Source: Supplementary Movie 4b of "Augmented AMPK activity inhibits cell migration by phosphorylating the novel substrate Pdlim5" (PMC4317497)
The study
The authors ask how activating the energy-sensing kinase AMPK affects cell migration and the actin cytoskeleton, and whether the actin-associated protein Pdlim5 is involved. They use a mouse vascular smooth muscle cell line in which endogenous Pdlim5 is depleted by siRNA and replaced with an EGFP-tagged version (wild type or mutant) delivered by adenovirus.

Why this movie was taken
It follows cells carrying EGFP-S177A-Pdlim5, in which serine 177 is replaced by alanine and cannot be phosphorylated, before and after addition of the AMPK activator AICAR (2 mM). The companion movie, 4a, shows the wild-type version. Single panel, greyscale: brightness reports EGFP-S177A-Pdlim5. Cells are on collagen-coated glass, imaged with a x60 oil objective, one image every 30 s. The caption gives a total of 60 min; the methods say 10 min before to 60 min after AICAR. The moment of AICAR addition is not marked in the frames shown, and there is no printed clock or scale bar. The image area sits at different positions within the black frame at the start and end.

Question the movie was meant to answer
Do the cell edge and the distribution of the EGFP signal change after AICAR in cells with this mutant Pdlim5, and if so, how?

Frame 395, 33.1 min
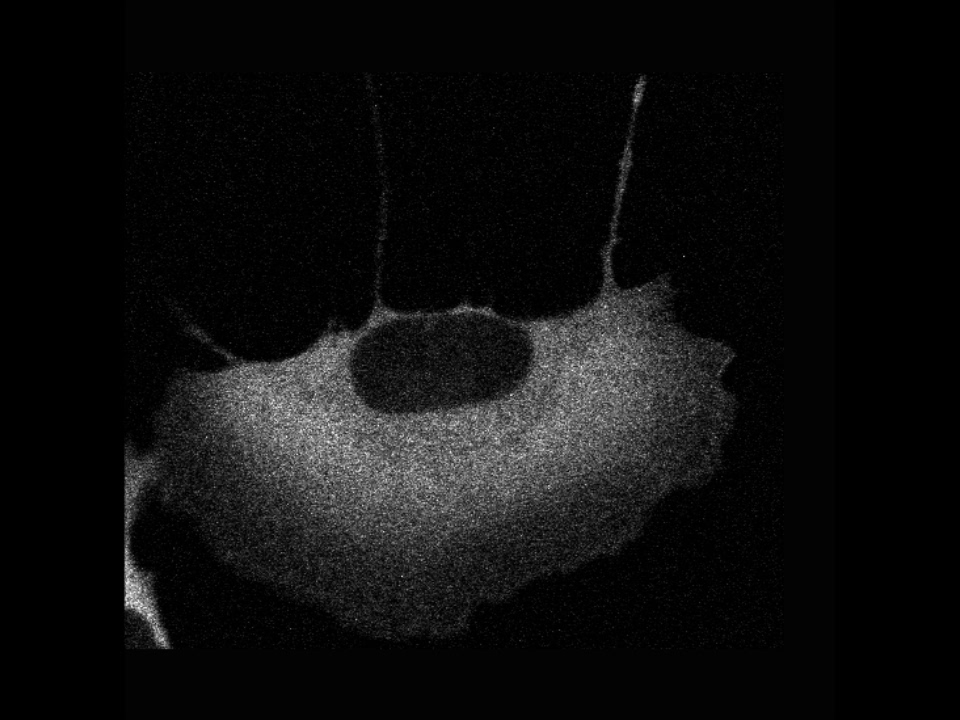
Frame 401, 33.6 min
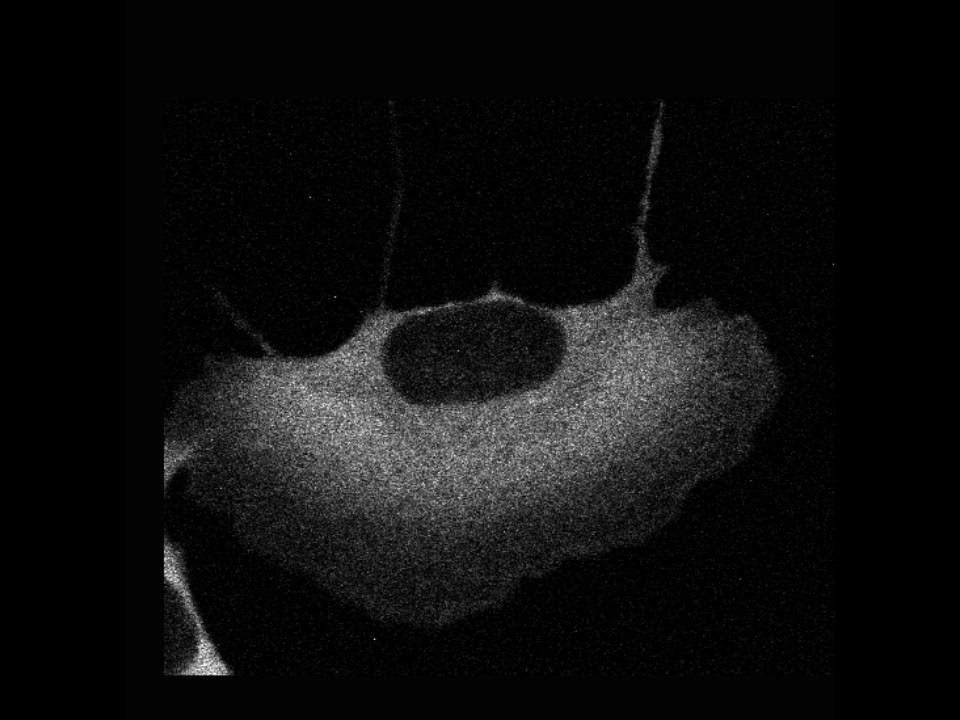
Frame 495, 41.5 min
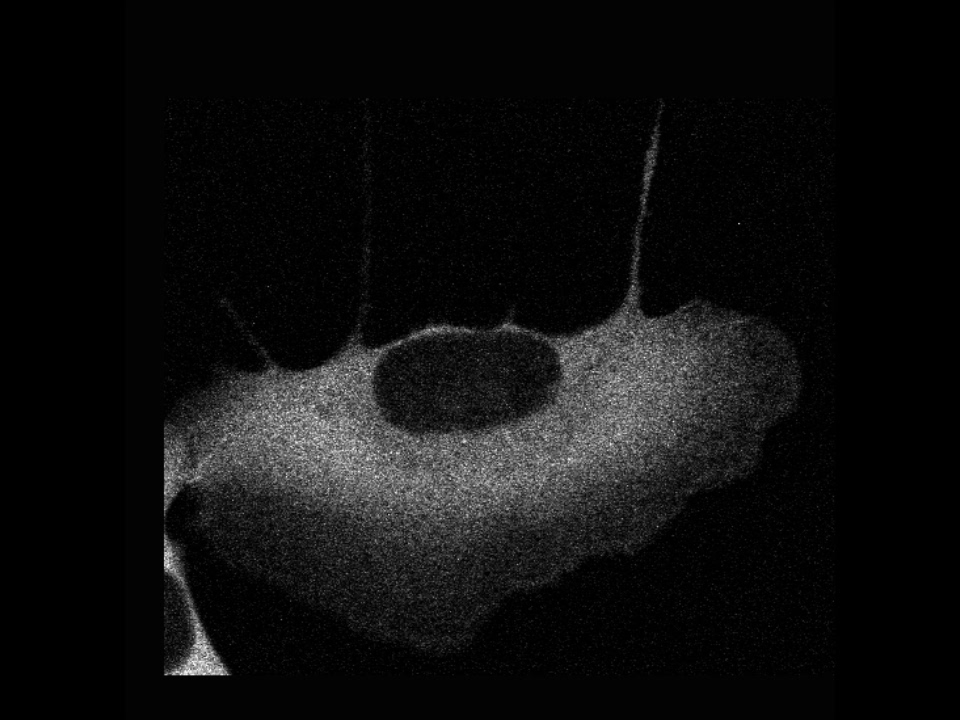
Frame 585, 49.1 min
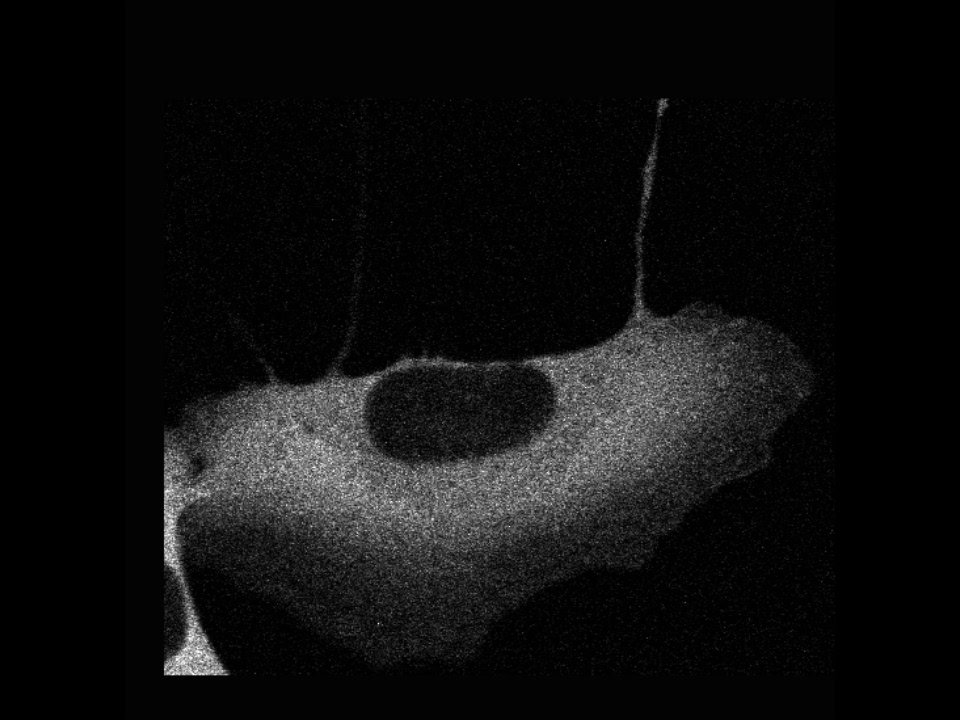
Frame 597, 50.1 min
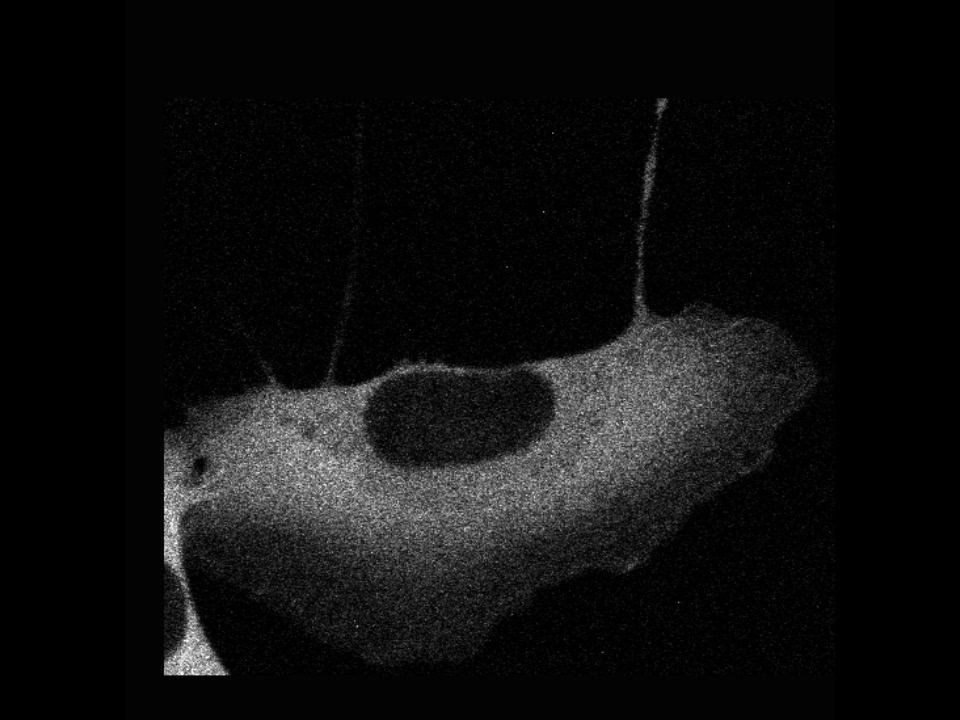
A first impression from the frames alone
The only persistent late bundle-like enrichment of the S177A mutant appears at the cell-cell contact. Seen: from 33.6 min a short bright streak of EGFP-S177A-Pdlim5 runs inward from where the flank meets the neighbour, then becomes shorter and clumped by about 48-49 min. The front and body stay diffuse over the same time. Known: Pdlim5 associates with actin bundles through alpha-actinin, and contacts can carry tension-bearing actin cables. Inference: blocking S177 may not prevent bundle entry. The mutant may simply lack a strong enough mechanical or adhesive cue elsewhere in this cell. A membrane fold or cell overlap would look similar.

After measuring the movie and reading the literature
Bright Pdlim5 streak where two cells touch
In the one cell contact filmed, a short bright streak of the mutant protein really is present, but its start is hidden by a jump in the recording and nothing in the movie tells us whether it is an actin bundle or the overlapping tip of the brighter neighbouring cell.

What cannot be tested comes first: this is one contact in one cell, with no actin or membrane marker, so the movie cannot say whether the streak is a bundle or an overlap, or what caused it.

A smooth muscle cell carrying non-phosphorylatable Pdlim5 meets a brighter neighbour at its left flank. A streak at the contact is real: 15 of 16 two-frame averages between frames 401 and 579 exceed the best of 36 control boxes elsewhere. It is not overwhelming. In a whole-cell search it is the strongest line in 12 of 16 windows, and a noise-scaled filter did not single it out. It moves with the contact and becomes short and clumped.

The start was not seen. Frame 401 is where the recording jumps: the image area and cell shift, and the outline changes as much as it usually does in about 4 min. Before the jump, 0 of 7 windows show a streak, although the neighbour already touches the flank.

Overlap by the neighbour's tip is slightly favoured (about 0.43). The streak first appears as the end of the neighbour's wedge, and peaks at 0.75-1.00 of its brightness in wide-field imaging. One measurement goes against this: the excess over the flank does not rise as the neighbour brightens (correlation 0.02). A bundle or adhesion at the contact is nearly as likely (about 0.38), since a straight bar partly separates from the wedge at frames 441-477. A fold or bridge is possible too (about 0.17): a hole opens beside the late clump and nears background by frame 591.

The wider point, that an alanine at 177 does not keep Pdlim5 off actin, does not rest on this streak. The paper says so, and this cell shows early streaks of equal strength before the expected AICAR addition. The idea of a mechanical cue is untested. The wild-type movie offers no matching collision (0 of 1). Figure 5c shows the contact without comment.

The nearest known result is PDLIM5 on F-actin fibres at adherens junctions (PMC6262774); colliding fly hemocytes build a stress fibre inward from a contact (PMC4398973). If the streak is a bundle, what is left as new is a single live S177A example. LifeAct, a membrane marker and z-stacks at several new contacts would decide it.

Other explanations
(a) S177A-Pdlim5 on an actin bundle or adhesion at the contact, in either cell, about 0.38. For: narrow straight bar pointing inward from the notch; excess independent of neighbour brightness; strength similar to this cell's early bundles. Against: onset unseen, excess does not grow with time (Spearman 0.05), no actin marker, one contact. (b) Membrane fold or cytoplasmic bridge between the notch and a hole, about 0.17. For: the hole deepens from 36 to 6 grey levels by frame 591 (background 3) beside the late clump. Against: the streak precedes a clear hole. (c) Noise or display artefact, about 0.02: 15 of 16 windows exceed all 36 control boxes; a few bright pixels reach 180-244, and the neighbour has under 1% of pixels at 235 or more. (d) A local mechanical cue recruits the mutant: a sub-case of (a); no force was measured.

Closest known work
PMC6262774 (opened at passages), nearest: PDLIM5/7 relocate partly to stress fibres and F-actin fibres at adherens junctions in sparse cells and bind alpha-actinin. Same: Pdlim5 on actin at contacts. Differs: not S177A, not a live collision, not smooth muscle. PMC4317497 (source, opened in part): same cell; Ser177-independent actin co-localisation stated; contact not discussed. PMC4398973 (opened at passages): colliding fly hemocytes form a zyxin punctum and a transient stress fibre running inward from the contact; different cells and LIM protein. PMC2845098 (abstract only): endothelial junctions attached to stress-fibre ends. PMC3749209 (abstract only): LIM domains at strained stress fibres. PMC8342753 (abstract opening only): metformin, AMPK-Pdlim5 migration. Left as new, if the streak is a bundle: one live S177A example at a fresh contact.

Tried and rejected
Noise-scaled ridge filter: did not single out the contact. Whole-body inventories: contaminated by the nuclear rim where the mask failed, and 4 of 16 windows had an equal or stronger body spot, so uniqueness is not claimed. Brightness tracking of the neighbour as proof of overlap: rejected, it is a shared trend; the excess does not follow the neighbour. Reading the onset from pre-jump frames: 0 of 7 windows show a streak, but the jump hides when it began. Length of the missing interval: not determined. The first version's '16 of 16', '120 images' and 0.55 for overlap were corrected to 15 of 16 above all controls, 122 images and 0.43.

